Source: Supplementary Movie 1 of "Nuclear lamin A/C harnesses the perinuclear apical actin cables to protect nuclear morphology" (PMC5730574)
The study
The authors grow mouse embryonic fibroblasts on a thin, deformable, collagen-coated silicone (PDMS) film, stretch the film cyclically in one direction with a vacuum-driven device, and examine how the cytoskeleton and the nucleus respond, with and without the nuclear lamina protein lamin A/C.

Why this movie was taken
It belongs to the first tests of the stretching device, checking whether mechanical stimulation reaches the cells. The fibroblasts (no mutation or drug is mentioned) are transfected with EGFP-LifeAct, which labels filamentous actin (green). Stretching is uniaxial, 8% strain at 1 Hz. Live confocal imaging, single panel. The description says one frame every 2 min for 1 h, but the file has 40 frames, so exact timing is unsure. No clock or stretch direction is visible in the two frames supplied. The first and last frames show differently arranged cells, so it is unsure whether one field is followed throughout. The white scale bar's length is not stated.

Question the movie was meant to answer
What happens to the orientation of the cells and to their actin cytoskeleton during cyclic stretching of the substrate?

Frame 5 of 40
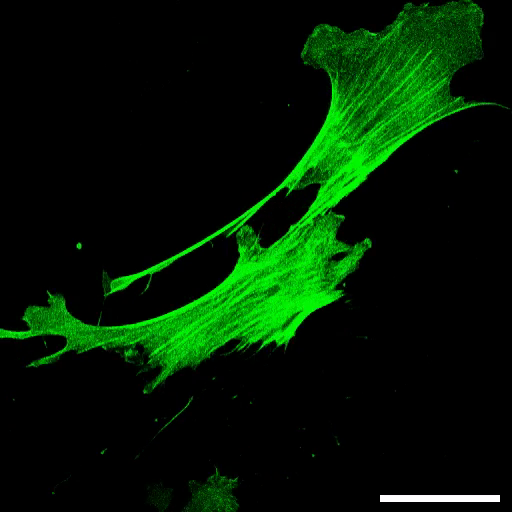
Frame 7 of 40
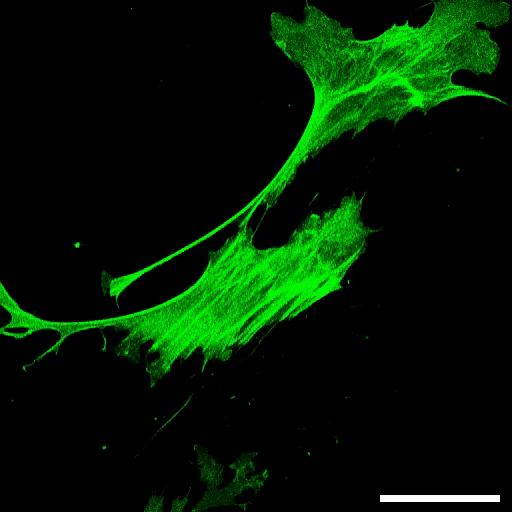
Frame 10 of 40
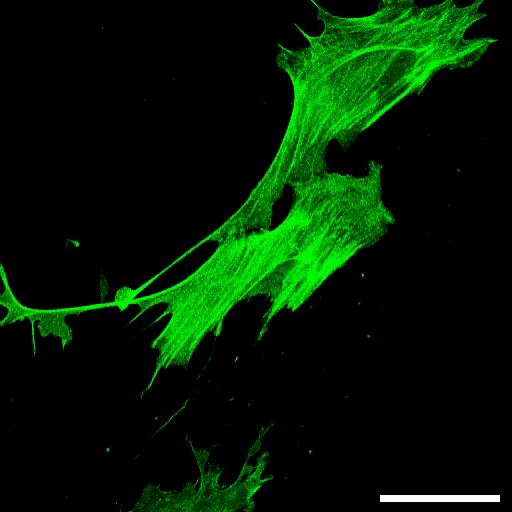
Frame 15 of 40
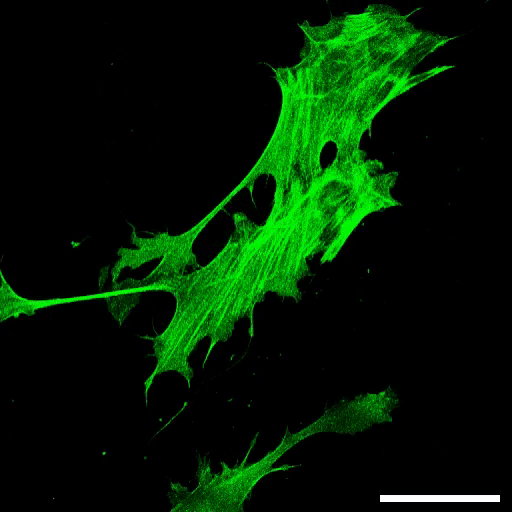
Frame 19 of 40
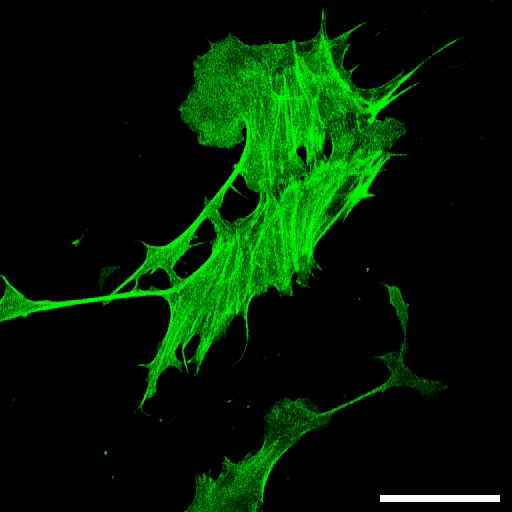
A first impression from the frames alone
Stress fibre turning comes in steps around the loss of anchors. Seen: the rear against the lower cell releases between frames 6 and 7, parallel order breaks down, and a new parallel array is present by about frames 10-11. The opposite end withdraws around frames 14-15 with disorder, and the fibres then swing upright by frame 19. Inference: strain may act mainly by making off-axis adhesions fail, after which fibres rebuild between surviving anchors. Orientation would then be limited by anchor failure rather than by continuous rotation. With one cell, the order could be chance.

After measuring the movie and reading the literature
Does losing grip turn stretched fibres? Undecided
In one stretched cell the actin cables turn upright unevenly; its single largest loss of grip was followed by a swing the wrong way, but the next four largest withdrawals came with turns the expected way, so whether losing grip drives the turning cannot be told from this movie.

What cannot be tested comes first: there is no adhesion marker, no unstretched movie and only two measurable cells. Whether loss of anchors causes fibre turning is therefore undecided.

The first reader saw the upper cell's actin cables turn in steps around two losses of grip. The first event is real. Between frames 6 and 7 its rear pulls free; 6,370 pixels of cell area vanish, the most in the movie, and fibre order falls from 0.73 to 0.48, recovering by about frame 10. Debris on the film does not jump. But the accompanying turn is backward: the mean angle from the stretch axis, which had risen from 38 to 51 degrees, drops to 34 and is 48 at frame 14. Other weightings, a common area and moved boundaries give the same result.

That is one event. The next four largest losses in this cell all went with forward turns. A backward swing after release is thus not a rule.

The main turn, 48 to 94 degrees, runs over frames 14-19. The right arm withdraws meanwhile, though one far tip stays fixed until frame 19 and is cut off by frame 20. An upright bundle was already present on the left and spread; right-arm fibres stayed oblique until they disappeared. About a third of the turn is loss of that oblique region, and two thirds is change within shared area.

The lower cell turns about 70 degrees, mostly more gradually. In a first, rougher test its turning seemed unrelated to area loss; with the same rule for both cells it is related (rho 0.49), as in the upper cell (0.43). This favours the first reader. Against it, a test allowing for slow trends gives p 0.051 in the upper cell, signed turning is not significantly linked in either cell, some turning precedes loss, and in both cells the largest loss came with no forward turn.

The simplest account remains known: strained fibres are lost and those near the low-strain direction persist (PMC2656616), with ordinary rear release. The first reader's mechanism is itself in print as a model (PMC3495948), and break-and-rebuild has been proposed (PMC2930005).

The paper shows these cells in Fig. 1a, whose 15- and 30-minute panels match frames 6 and 16 and skip the backward swing. Figs 3-5 and Supplementary Figs 1-2 do not show such events. What is left as new is a single, measured setback in a single cell.

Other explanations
1) Anchor failure gates turning, the first reader's idea (about 22%, raised from my first version). For: size of turn and area lost correlate at lag 0 in the upper cell (rho 0.43; 0.33 without f7 and f19) and in the lower cell (rho 0.49, p 0.002, all frames; 0.38, p 0.07, f1-24); 4 of the 5 largest upper losses go with forward turns. My earlier lower-cell value (rho 0.14) used a rougher region for area lost and is superseded. Against: a shift test that respects autocorrelation gives p 0.051 (size) and 0.077 (signed) in the upper cell; signed rho is 0.27 (p 0.09) and, lower cell, 0.26 (p 0.11); the largest loss in each cell (2 of 2) goes with no forward turn; one far tip holds through the main swing. Lag 0 gives no order of cause.
2) Migration and shape change that would occur without stretch (about 13%). For: retraction, leftward lamella, moving third cell. Against: 2 of 2 cells end near perpendicular; population shift in the paper. No unstretched movie to test it.
3) Pulling or contact by the lower cell (about 4%): the release is at the contact; not separable.
4) Artefact or splice (about 1%): debris and brightness steady. Uneven frame timing is likely and affects speeds only.

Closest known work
Nearest: PMC3495948 (opened at passages), a model in which cyclic stretch destabilises adhesions, whose sliding or relocation rotates fibres: essentially the first reader's mechanism. PMC2930005 (opened at passages): proposes fibre failure unloads adhesions, which disassemble and are rebuilt with a new fibre; this covers break-and-rebuild. PMC2656616 (opened at passages): strained fibres disassemble faster and accumulate in the least-strained direction, as in my best explanation. PMC3810461 (opened): reviews the dispute between continuous reorganisation and disruption with reassembly; adhesion disassembly rarely seen in spreading cells. PMC8292395 (opened): retraction then transverse extension in epithelial cells. PMC7596055 (opened): early loss of dorsal fibres and their lateral adhesions. PMC6050267 (opened): fibre rolling in keratocytes, different. PMC2758800 (adhesion sliding): not available. PMC2917357: search result only. Left as new: one cell's measured backward swing and recovery after one release.

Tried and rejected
Withdrawn from my first version: that the lower cell's turning is unrelated to its area loss, and that it refutes the idea. With the same mask rule in both cells the link is rho 0.49. The lower cell also has large losses (f3, f15) and an order drop of 0.12 at f15, and 6 backward steps against 10 in the upper cell, so it is steadier, not perfectly smooth. Its late angles dip 91 to 81 deg over f34-37. The f3 loss was checked by eye: lower margin and right spike withdraw and fragments stay on the film.
Lags -4 to +4, signed and unsigned (18 tests): besides lag 0, nominal results at lag -1 (size, p 0.04) and lag -4 (signed, p 0.03), i.e. turning before loss; uncorrected. Order change versus loss: rho -0.22, p 0.18. First debris windows before f13 in a check were contaminated by the lower cell; tip values in f26 and f29 caught other objects; both ignored. Touching cells were split by hand and the upper cell leaves the top of the field in many frames.

